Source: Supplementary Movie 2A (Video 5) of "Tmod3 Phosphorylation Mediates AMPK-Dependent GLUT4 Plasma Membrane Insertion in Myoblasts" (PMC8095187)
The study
The authors use cultured L6 myoblasts (rat muscle precursor cells) to ask whether Tmod3, a protein that caps actin filaments, has a role in how cells respond to activation of the energy sensor AMPK by the drug AICAR.

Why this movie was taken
It is the no-AICAR (basal) member of a control/AICAR pair. The cells had their own Tmod3 knocked down by shRNA and were given back normal (wild-type, WT) Tmod3. They were serum starved for 2 hours. They stably express Lifeact-tdTomato, which labels F-actin (shown in grey; brighter means more labelled F-actin near the coverslip). Imaging is by TIRF microscopy, which lights only about the lowest 200 nm of the cell. Single panel; one frame every 15 s for 30 min (121 frames). Scale bar 10 µm. The white square marks a representative region used for intensity measurement.

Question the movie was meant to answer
What does F-actin near the cell's lower surface do over 30 min without AICAR, in cells carrying normal Tmod3?

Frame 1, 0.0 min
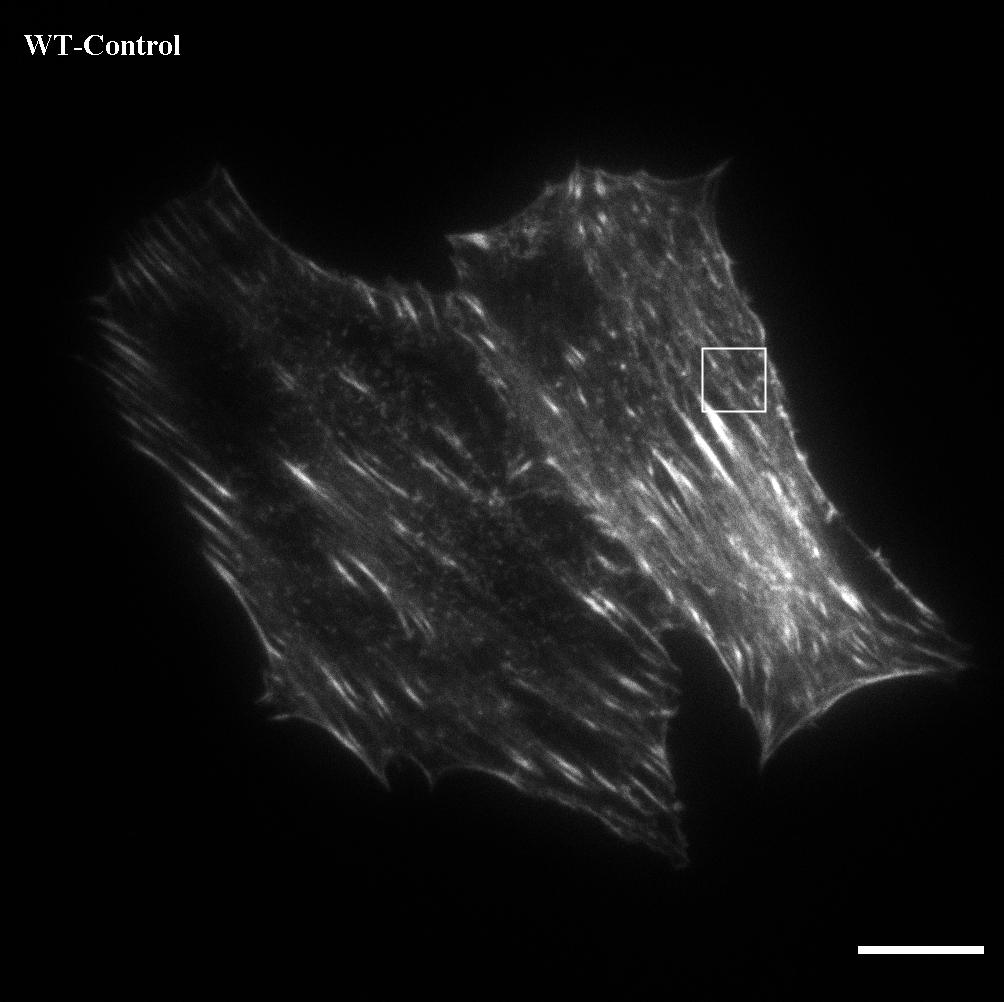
These neighbouring myoblasts hold themselves spread by pulling on the coverslip through stress fibres, bundles of F-actin crosslinked and tensioned by myosin II. Filaments grow mainly at their barbed ends and lose subunits at their pointed ends. Tmod3 caps pointed ends, helped by tropomyosin, so it slows that loss and steadies the network. Here wild-type Tmod3 replaces the depleted native protein, and without AICAR the movie tests how far basal turnover alone remodels the basal cortex. In other cells, cortical actin also influences vesicle delivery to the membrane, including that of glucose transporters, which is one reason AMPK's effect on it matters in muscle.

At the start, the cells look adherent and under tension. Lifeact marks roughly parallel bundles along much of each cell, and the free edges bow inward between pointed corners, as expected where contractile actin spans anchored sites. The short, intense streaks are probably bundle ends at focal adhesions, though no adhesion marker confirms this. Finer mesh and puncta lie between them, and no broad lamellipodium is evident, which fits serum starvation. One cell has a denser signal than its neighbour; more F-actin, higher Lifeact expression or closer contact within the TIRF layer could each explain that. Turnover cannot be judged from a single frame.

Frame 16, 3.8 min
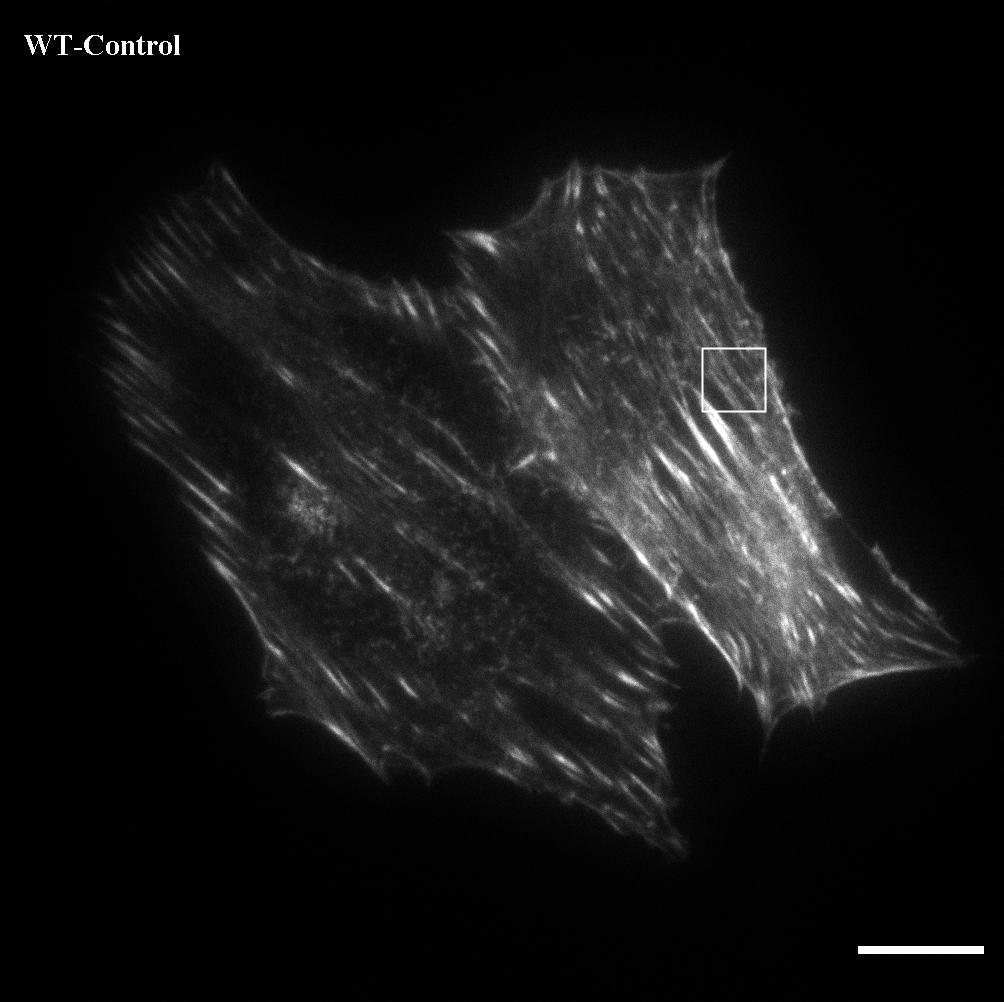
These myoblasts keep their load-bearing actin in place while the finer cortex between the bundles remodels within minutes, so basal turnover is active without AICAR. Most stress fibres and their bright ends hold position, as expected if their filaments are crosslinked and anchored while subunits exchange; Lifeact cannot show that exchange directly.

In the dimmer cell, a cloud of fine F-actin builds beside a persistent bundle, faint by about 2.5 min and distinct by 3.8 min. Its local onset and mesh-like texture suggest a burst of assembly, probably Arp2/3-branched, like the basal actin patches and waves of other cells. Membrane settling closer to the coverslip could also brighten it.

The brighter cell loses many puncta from its upper half and shows more continuous thin bundles there, including inside the measured square. Its lower pointed corner draws back, leaving a thin strand, probably a retraction fibre, which suggests that contractile tension has outlasted adhesion there.

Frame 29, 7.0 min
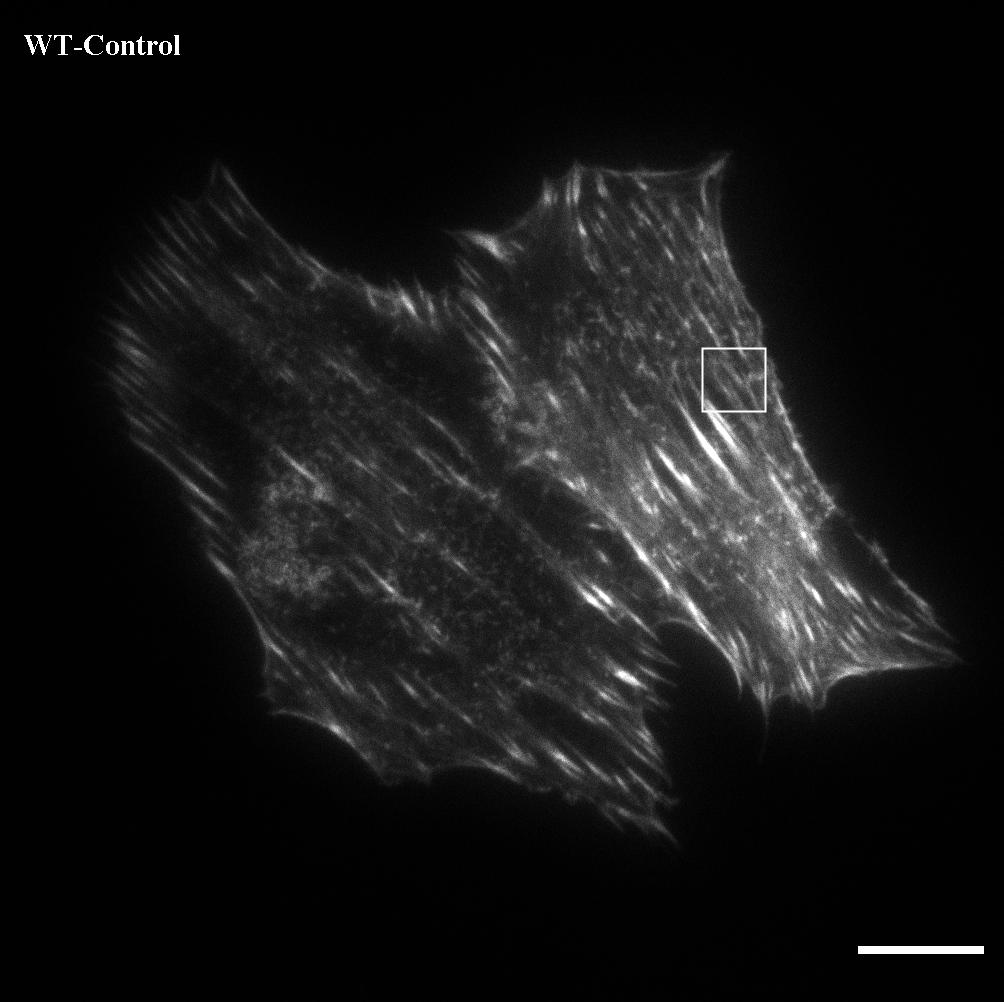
Basal actin assembly now travels through the cortex instead of staying where it began, still without AICAR. In the dimmer cell, the fine F-actin cloud spreads from its starting bundle toward the nearby cell edge at roughly 1-2 µm per minute, while its original bright core fades back almost to baseline by about 5 min. A second small patch lights up ahead of it, beside the edge, by about 4.8 min and merges with it by 7.0 min, so part of the spread is new ignition rather than a continuous front. Growth ahead with loss behind fits an actin wave, in which nucleation, probably through Arp2/3, triggers its own delayed shutdown; ventral waves in U2OS cells move at about 1.6 µm per minute (PMC3206032). A moving zone of closer contact remains possible.

The brighter cell regains puncta and short, curved filaments in its upper half from about 5.5 min, so their earlier loss was transient. More puncta then appear progressively toward its lower end as the smooth haze there thins, perhaps a second wave. The main stress fibres mostly persist, so this remodelling largely spares the tensioned bundles. Whether Tmod3 shapes it cannot be judged from this movie alone.

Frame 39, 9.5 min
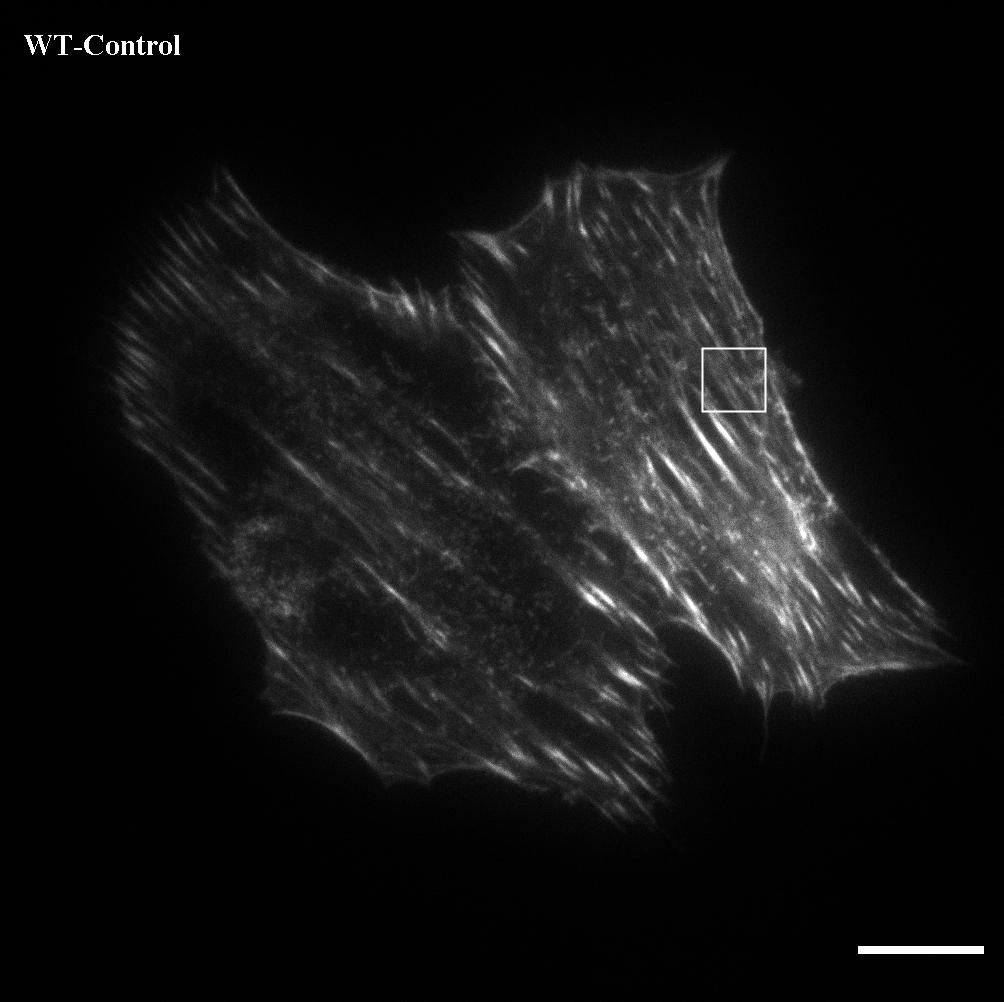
The actin wave in the dimmer cell reaches the cell edge and turns along it. Its fine F-actin opens into a partial ring by about 8.2 min; by 9.5 min the side near its origin has dispersed, while a smaller patch still advances beside the edge at roughly 1 µm per minute into previously clear cortex. Disassembly trailing the front strengthens the case for a wave. Part of its fainter look at 9.5 min is a brief dimming of the whole field. Thin, continuous bundles now show more clearly where the cloud began. Perhaps the branched network was masking them, or its loss freed actin and space for linear bundles.

The same cell is also giving up ground. Its corner facing the gap has drawn back about 4 µm since the start, leaving thin strands, and the row of bundle ends along its far edge has crept inward by a little over 1 µm. Adhesions there probably slide or let go under myosin II pull, as they can in other cells (PMC11217342).

In the brighter cell, upper-half puncta thin out again and the curly mesh along the cell-cell border fades. Lower down, puncta give way to haze by about 8.2 min, then partly return, more like repeated local assembly and loss than the single second wave I suggested earlier. A small, faint protrusion appears at the free edge beside the measured square from about 9.0 min. The interior stress fibres persist.

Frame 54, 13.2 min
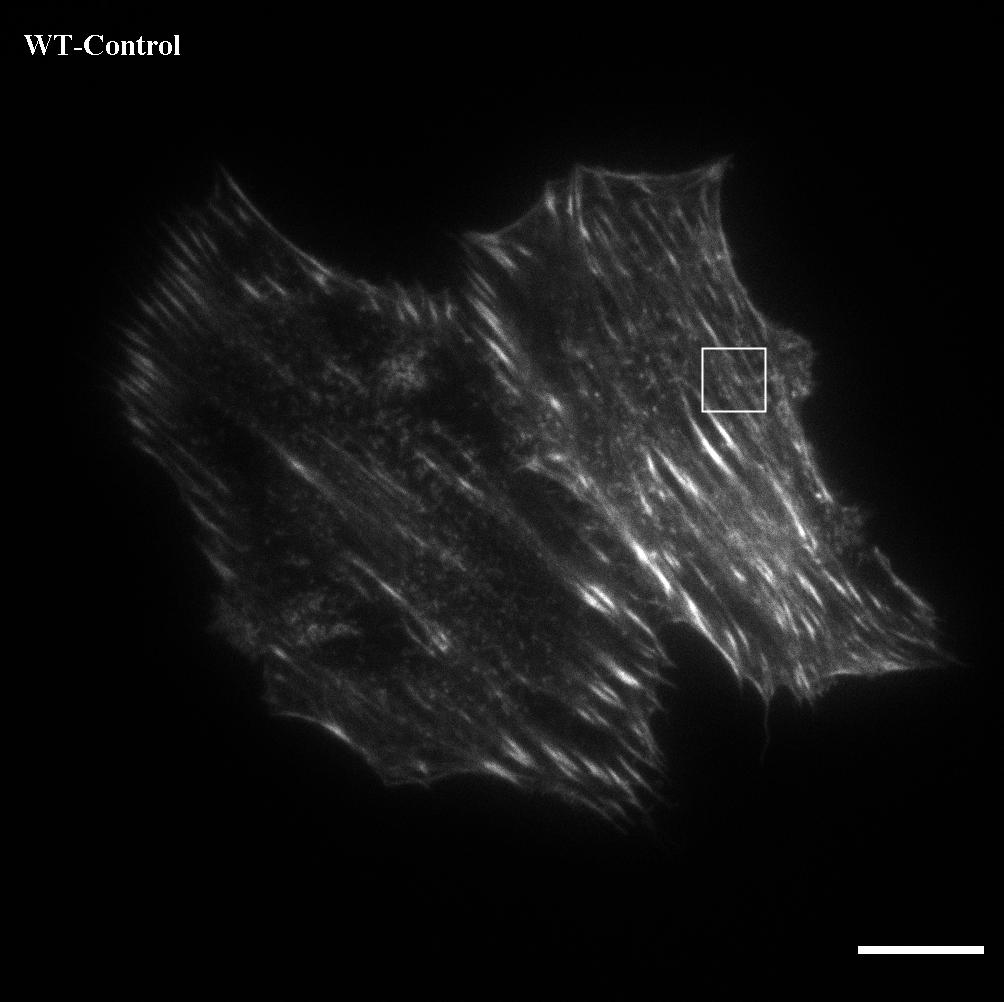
Branched-type assembly now appears to push out the cell edge as well as remodel the cortex, even without serum or AICAR. Beside the measured square, the brighter cell's faint protrusion becomes a ruffled lobe reaching about 3 µm past the edge bundle, and a smaller one forms farther down the same edge from about 11 min, at first filling the clear zone just inside a thin edge strand. Their fine mesh and irregular rims suggest local lamellipodia, probably Rac- and Arp2/3-driven. The stress fibres behind them barely move, so protrusion emerges between tensioned sites without the cell releasing its grip.

In the dimmer cell, the wave keeps travelling and divides from about 11.5 min. One arm moves inland at roughly 1 µm per minute and is still dense near 13 min; the other meets the edge, where a faint fringe extends nearly 2 µm by 13.2 min. A separate patch appears in its upper half around 12.5 min, so the cortex has more than one excitable site. Mesh along the cell-cell border also returns, then weakens by 13.2 min, supporting repeated assembly and loss. The whole field is about 10% dimmer from 11 to 13.5 min, so small losses of brightness here mean little.

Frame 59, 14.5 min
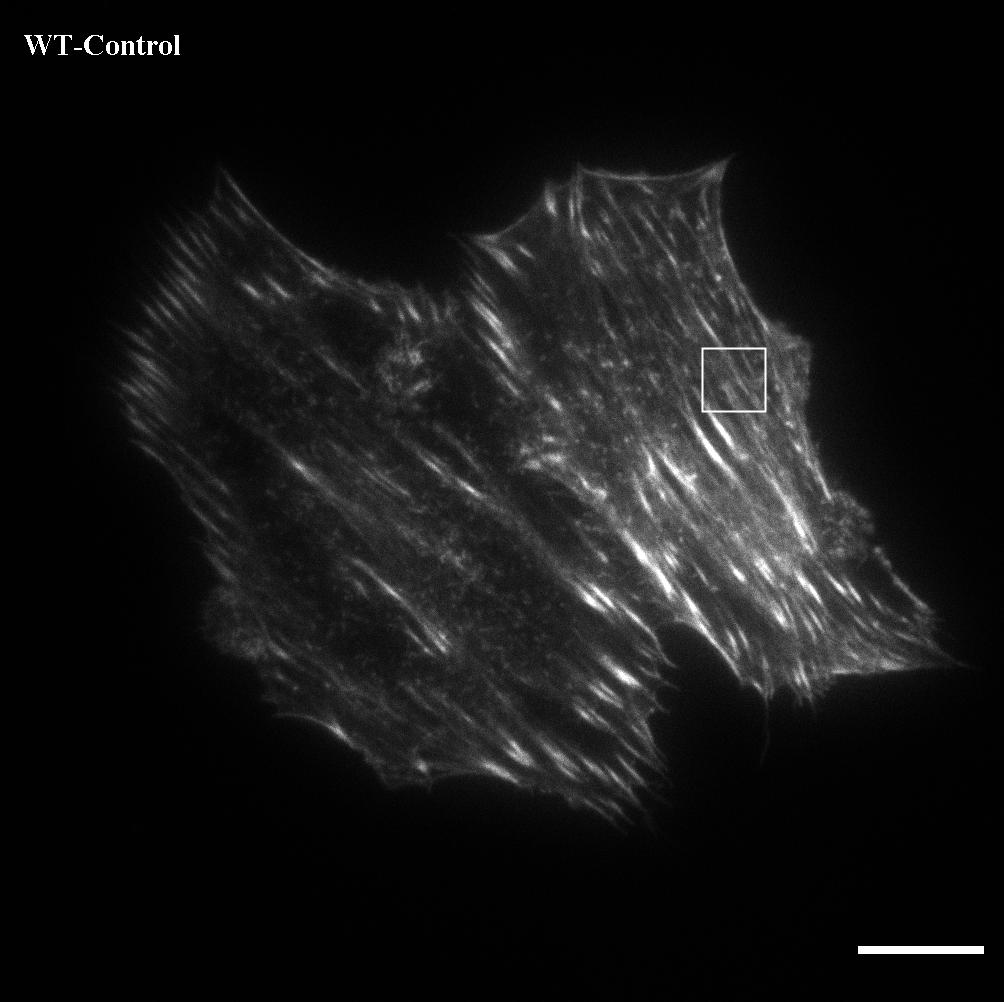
The dimmer cell's wave now seems to spend itself at the edge: its inland fine F-actin fades by about 14.0 min, while the neighbouring fringe strengthens and advances roughly another 1 µm. Assembly shifting from cortex to margin fits a wave that feeds a protrusion when one of its arms meets the edge; in neutrophils, such waves are proposed to drive migration (PMC3206032). Two independently timed sites are also possible. Its separate upper patch strengthens until about 14.2 min, then looks patchier, with short curved filaments around a dimmer middle, much as the first cloud opened before it dispersed.

In the brighter cell, the upper lobe stalls while the mesh of the lower one widens to about 4 µm and bulges 1-2 µm past the old edge line, so protrusions along one edge run on separate clocks, probably set by local Rac activity. Mesh at the cell-cell border condenses into short, bright filaments, and fine branches sprout beside a bundle in mid-cell by 14.2-14.5 min. The whole field brightens by about 9% at the last frame, but these changes of shape exceed that. The main stress fibres still hold, so this basal turnover continues without visible loss of anchorage.

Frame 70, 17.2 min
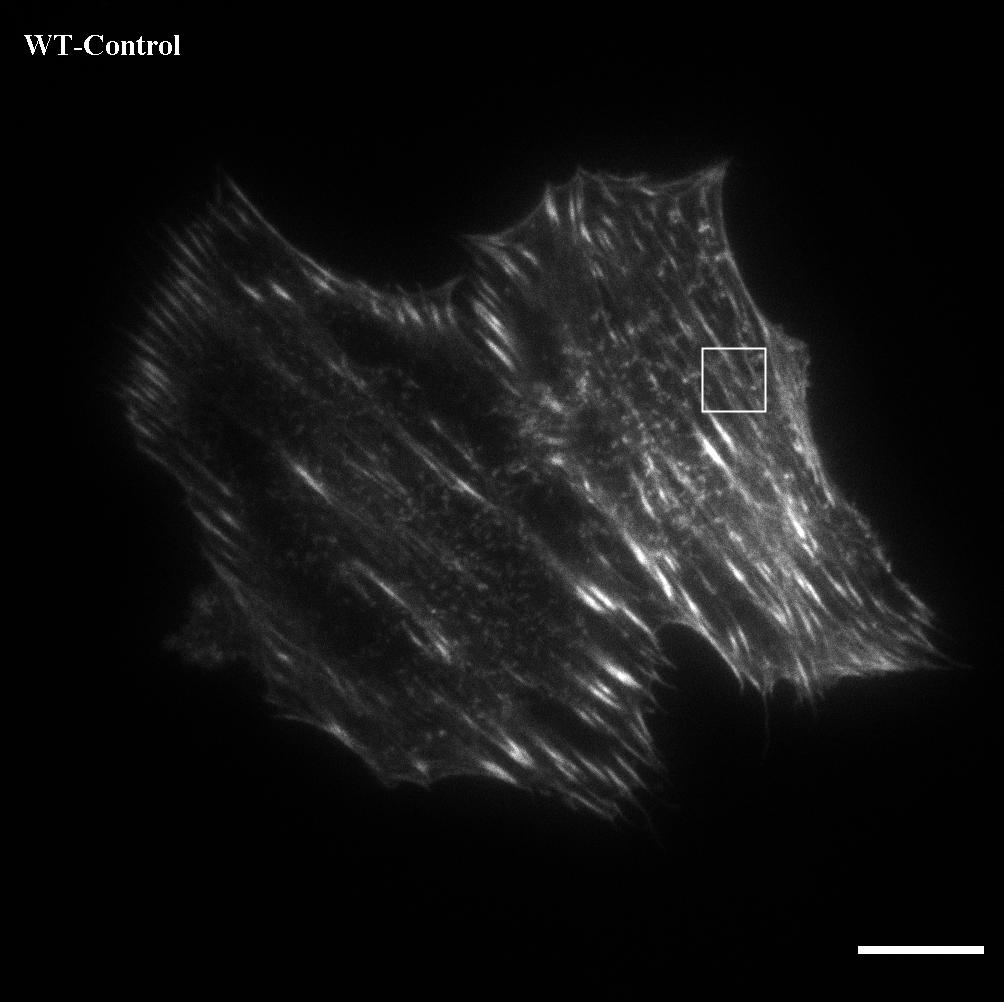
The brighter cell reorganises its mid-cell cortex from smooth, hazy F-actin into discrete puncta and short, curved filaments. They first gather around the mid-cell bundles by about 15.5 min, then spread through the middle in the next minute or so and reach dense coverage by 16.8 min. Local nucleation, probably by Arp2/3, or breakup of a finer network could produce this; thinning haze may also unmask existing puncta. Several mid-cell bundles become shorter or beaded, so remodelling does not spare every bundle as I implied earlier, although those near the cell ends mostly hold.

Along its free edge, the lower lobe stops bulging by about 16.0 min and its mesh thins by 17.2 min, but the cell keeps the ground behind it: the ragged rim flattens into a smooth margin up to about 1 µm outside the old edge line, while the upper lobe also persists. Assembly there has slowed without collapse, so new adhesion probably holds the margin.

In the dimmer cell, the upper patch disperses by 15.0 min without reaching an edge, but the lower fringe advances another 2-3 µm, so only some assembly sites lead to protrusion.

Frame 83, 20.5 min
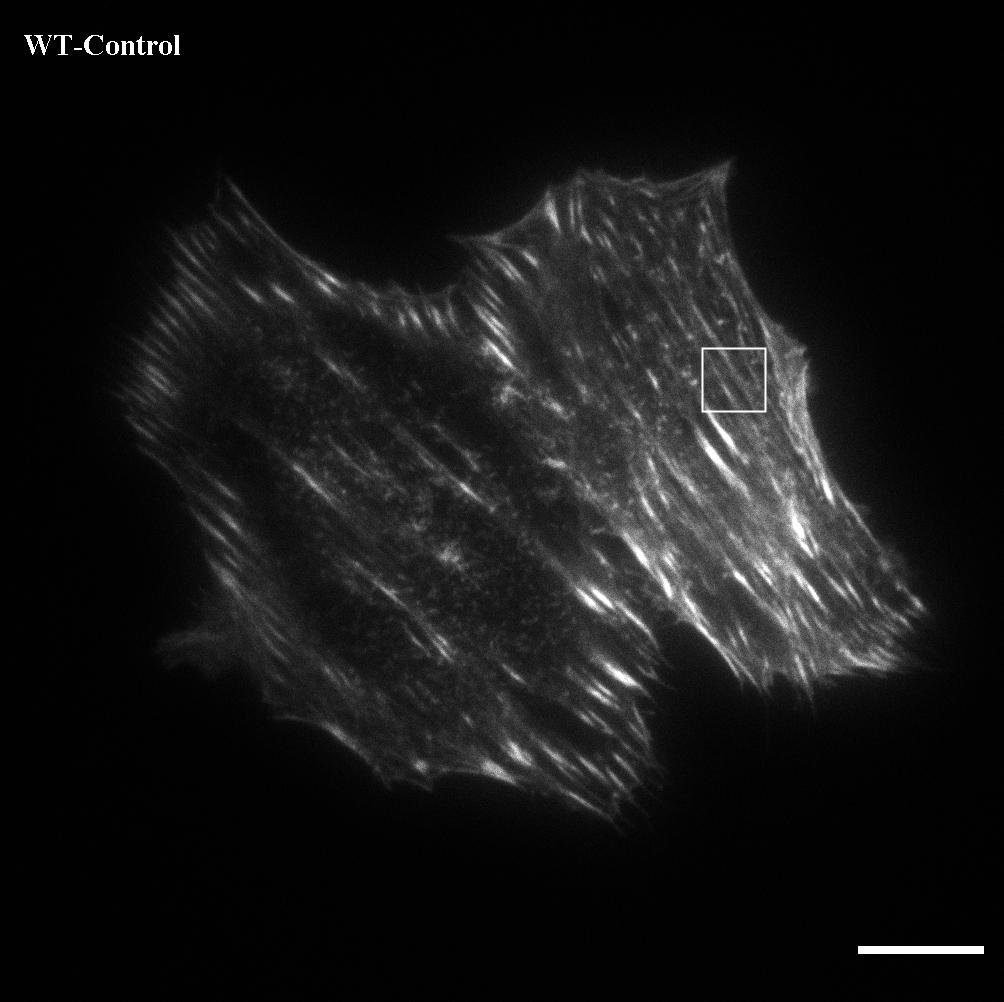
The brighter cell reverses its mid-cell reorganisation: the dense puncta thin from about 17.8 min, and by 20.5 min smoother F-actin and more continuous bundles prevail, despite a brief return of puncta beside the bundles near 19.5 min. The bundle shortening and beading I described earlier was therefore at least partly reversible, or partly puncta obscuring intact bundles. Repeated assembly and loss within minutes fits an excitable cortex laid over a steadier contractile frame.

The upper lobe gains a brighter, straighter bundle along its margin, which now runs down toward the rim of the former lower lobe, suggesting that protrusive mesh at both is being consolidated into tension-bearing actin, probably with new adhesion. The cell's lower outer corner meanwhile blunts and draws in by about 2-3 µm, leaving only faint fibres, so grip is lost locally.

In the dimmer cell, a star-shaped F-actin cluster forms mid-cell from about 19.5 min, perhaps local nucleation or myosin gathering filaments. Fine mesh also returns in its upper half. The lower fringe gains about 1 µm more, peaks near 19.5 min at roughly 6-7 µm beyond the original edge, then narrows to a linear streak and begins to draw back.

